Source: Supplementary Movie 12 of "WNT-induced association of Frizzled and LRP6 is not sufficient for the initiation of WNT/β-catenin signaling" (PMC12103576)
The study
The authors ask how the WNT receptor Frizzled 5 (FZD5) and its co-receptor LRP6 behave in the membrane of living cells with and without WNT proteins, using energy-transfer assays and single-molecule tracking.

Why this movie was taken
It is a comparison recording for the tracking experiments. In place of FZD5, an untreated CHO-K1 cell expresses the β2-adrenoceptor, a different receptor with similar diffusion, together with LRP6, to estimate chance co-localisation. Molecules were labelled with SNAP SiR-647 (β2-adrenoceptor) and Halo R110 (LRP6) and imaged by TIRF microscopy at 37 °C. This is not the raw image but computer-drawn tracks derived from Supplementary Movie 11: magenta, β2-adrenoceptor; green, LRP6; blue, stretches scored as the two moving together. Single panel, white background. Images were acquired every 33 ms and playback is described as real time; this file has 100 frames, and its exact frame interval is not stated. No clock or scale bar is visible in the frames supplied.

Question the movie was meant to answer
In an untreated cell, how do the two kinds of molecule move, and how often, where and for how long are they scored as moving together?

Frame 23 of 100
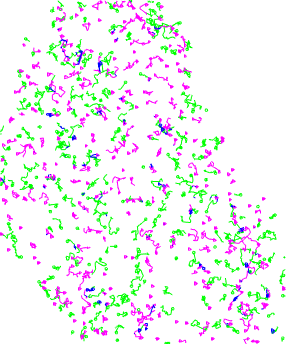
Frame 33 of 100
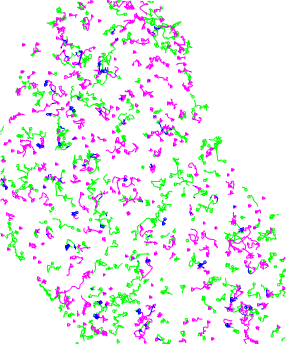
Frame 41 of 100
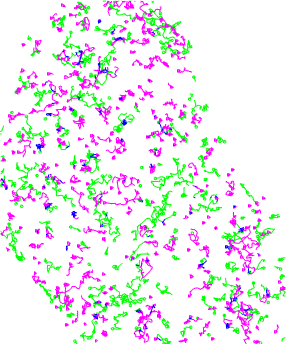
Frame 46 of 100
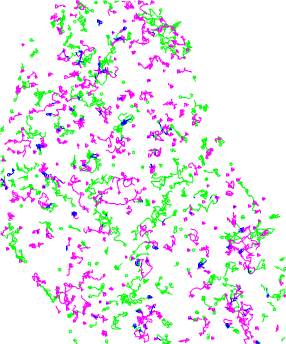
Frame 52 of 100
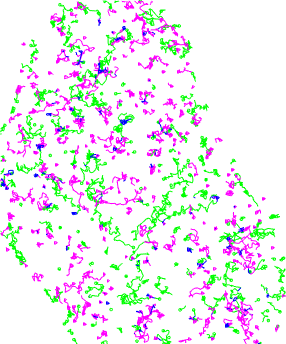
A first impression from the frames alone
The same small membrane site hosts adrenoceptor–LRP6 pairing again and again. Seen: a contact stretches into a shared path here by frames 14–17. Shared drawing thickens again near frames 37–39 and 54–62. A compact pair then sits at the same place from about frame 72 to 93, and an LRP6 path from the neighbouring looping track reaches it at frames 94–100. The notes treat these as separate encounters. Established: clathrin-coated structures, membrane-skeleton corrals and adhesions can slow or trap receptors. Inference: one small site may retain both receptors for seconds, so chance co-localisation may not be spatially uniform and a well-mixed control would underestimate its long tail. Repeat meetings of the same slow neighbours, or old drawn stretches that mark the place, could give the same picture.

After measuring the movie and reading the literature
A recurring receptor meeting place: slow neighbours, rescored
In one control cell, a spot where two unrelated receptors seem to pair repeatedly holds slow molecules of both kinds about 0.2 micrometres apart, so most of the repeats look like one long adjacency crossing a scoring cut-off, while what holds the molecules there is untested.

First, what is missing. No clathrin, caveolin, actin or adhesion marker was imaged, only one b2-adrenoceptor-LRP6 cell is supplied, and the whole-cell clustering tests did not favour a trap. The cause of retention is untested. Everything below concerns one site in one cell.

The recurrence of blue at about (79,61) is in the drawing, but part of it is old ink. New blue appears at frames 14-17, 38/40, then in small gains at 54-81 with a few pixels to 91; after that no frame adds more than 1 px.

The drawing registers onto raw Movie 11, with magenta and green exchanged; the same exchange holds for Movies 1 and 2. I therefore use raw channel names, not receptor names.

In frames 34-100 a green-channel spot is at the site in 64 of 67 frames and a dim other-channel spot in 47 of 67. In the 44 frames with both, they lie a median 213 nm apart, with a steady offset near 190 nm; 7 of 44 fall under the paper's 150 nm radius, with 10 crossings. Slow neighbours whose measured distance straddles the cut-off will be scored repeatedly without repeated arrivals. My tracker's 11 encounters, at a looser 223 nm, use only two fragments per channel.

Some measurements go against the simplest version. Two green-channel spots are present in 17 of 67 frames; one track leaves while another keeps the position, and a green spot was already there in 9 of the first 13 frames. The frame 14-17 encounter probably involved another other-channel molecule. So the site was not used by a single pair, and succession in a trap remains possible.

Cell-wide, contacts exceed a null made by shifting one channel 0.6-1.5 um (239 vs 185, p=0.033). Repeats per site (0.259 vs 0.212, p=0.21), repeat sites (4 vs 1.7, p=0.098), multi-molecule sites (p=0.46) and encounter length (2.68 vs 2.72 frames, p=0.69) do not. The same code finds the clear late WNT-3A case (62 vs 11.6 sites, p=0.016), though its multi-molecule statistic is underpowered (p=0.066 there). The claim that the control underestimates a long tail is not supported, and the control is measured in cells rather than assumed well mixed.

The paper shows immobile and confined LRP6 and FZD5 before ligand but no encounter map. Immobile EGFR in clathrin-coated pits is the nearest known case. What remains new is one illustrative site.

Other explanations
1) A membrane trap that holds several molecules of both kinds in succession (about 20%). For: handover 344 to 740 at nearly the same position, earlier occupancy there at frames 1-13, slow molecules in both channels, and more contacts cell-wide than the null (239 vs 185, p=0.033; total contact frames 640 vs 506, p=0.049). Against: repeat fraction 0.259 vs 0.212, p=0.21; several molecules of both channels 0.100 vs 0.088, p=0.46; repeat sites 4 vs 1.7, p=0.098. No clathrin, caveolin, actin or adhesion marker was imaged, so this cannot be decided here. Tracker identity swaps could mimic a handover.
2) Bleed-through or one particle seen in both channels (about 5%). Against: cross-channel signal -0.10 to 0.04 SD for magenta markers and -0.14 to -0.19 for green, and a steady offset of about 190 nm.
3) Real b2AR-LRP6 binding (about 5%). Against: the offset, a longest encounter within 150 nm of 12 frames against null 7-21, and the paper's BRET titration. For: the contact excess, which may also be sub-micrometre density structure.

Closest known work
Nearest opened: PMC4648588 (passages): EGFR alternates between free, confined and immobile; immobile receptors aggregate in clathrin-coated pits without needing ligand; uses a Ripley K test around immobile particles and state-dependent co-localisation thresholds. Same: slow receptors as places of encounter. Differs: one receptor, pits identified.
PMC11615292 (passages opened): receptor collides with slow ligand; PTH receptor-arrestin co-detections in clathrin clusters; co-localisation gaps up to 2 frames are bridged. Differs: ligand-driven, clathrin labelled.
PMC12103576 (source, opened): immobile and co-confined FZD5/LRP6 before ligand.
PMC4981600 (abstract opening only): simulated traps and receptor dimerisation.
Left as new: only one example, in one b2AR-LRP6 control cell, of slow molecules of both channels adjacent for about 2 s and scored repeatedly. Searches for receptor-G protein hot spot work did not return it.

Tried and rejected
My own earlier reading, one motionless molecule beside one neighbour, failed the follow-up test: at least two green-channel molecules were present. The 25 nm position spread is not used, because my 3x3 centroids are biased to pixel centres. Blue-onset clustering rejected: the onset rule excludes onsets near existing blue, forcing apparent repulsion, and misses the site. Registration failed until channels were allowed to swap. PSF width cannot identify the dyes: 139 vs 145 nm. Power: the multi-molecule statistic does not reach significance even in the WNT-3A cell (0.170 vs 0.079, p=0.066), so its negative is weak; repeat-site count and duration do find that case. At a 2.1 px radius, 13 repeat sites exist in the control cell and this one has most encounters (11); in 7 of 13 one channel has a single track fragment, with no null run for that count. Tracker: recall 0.87-0.95, frame-1 precision 0.62-0.65.

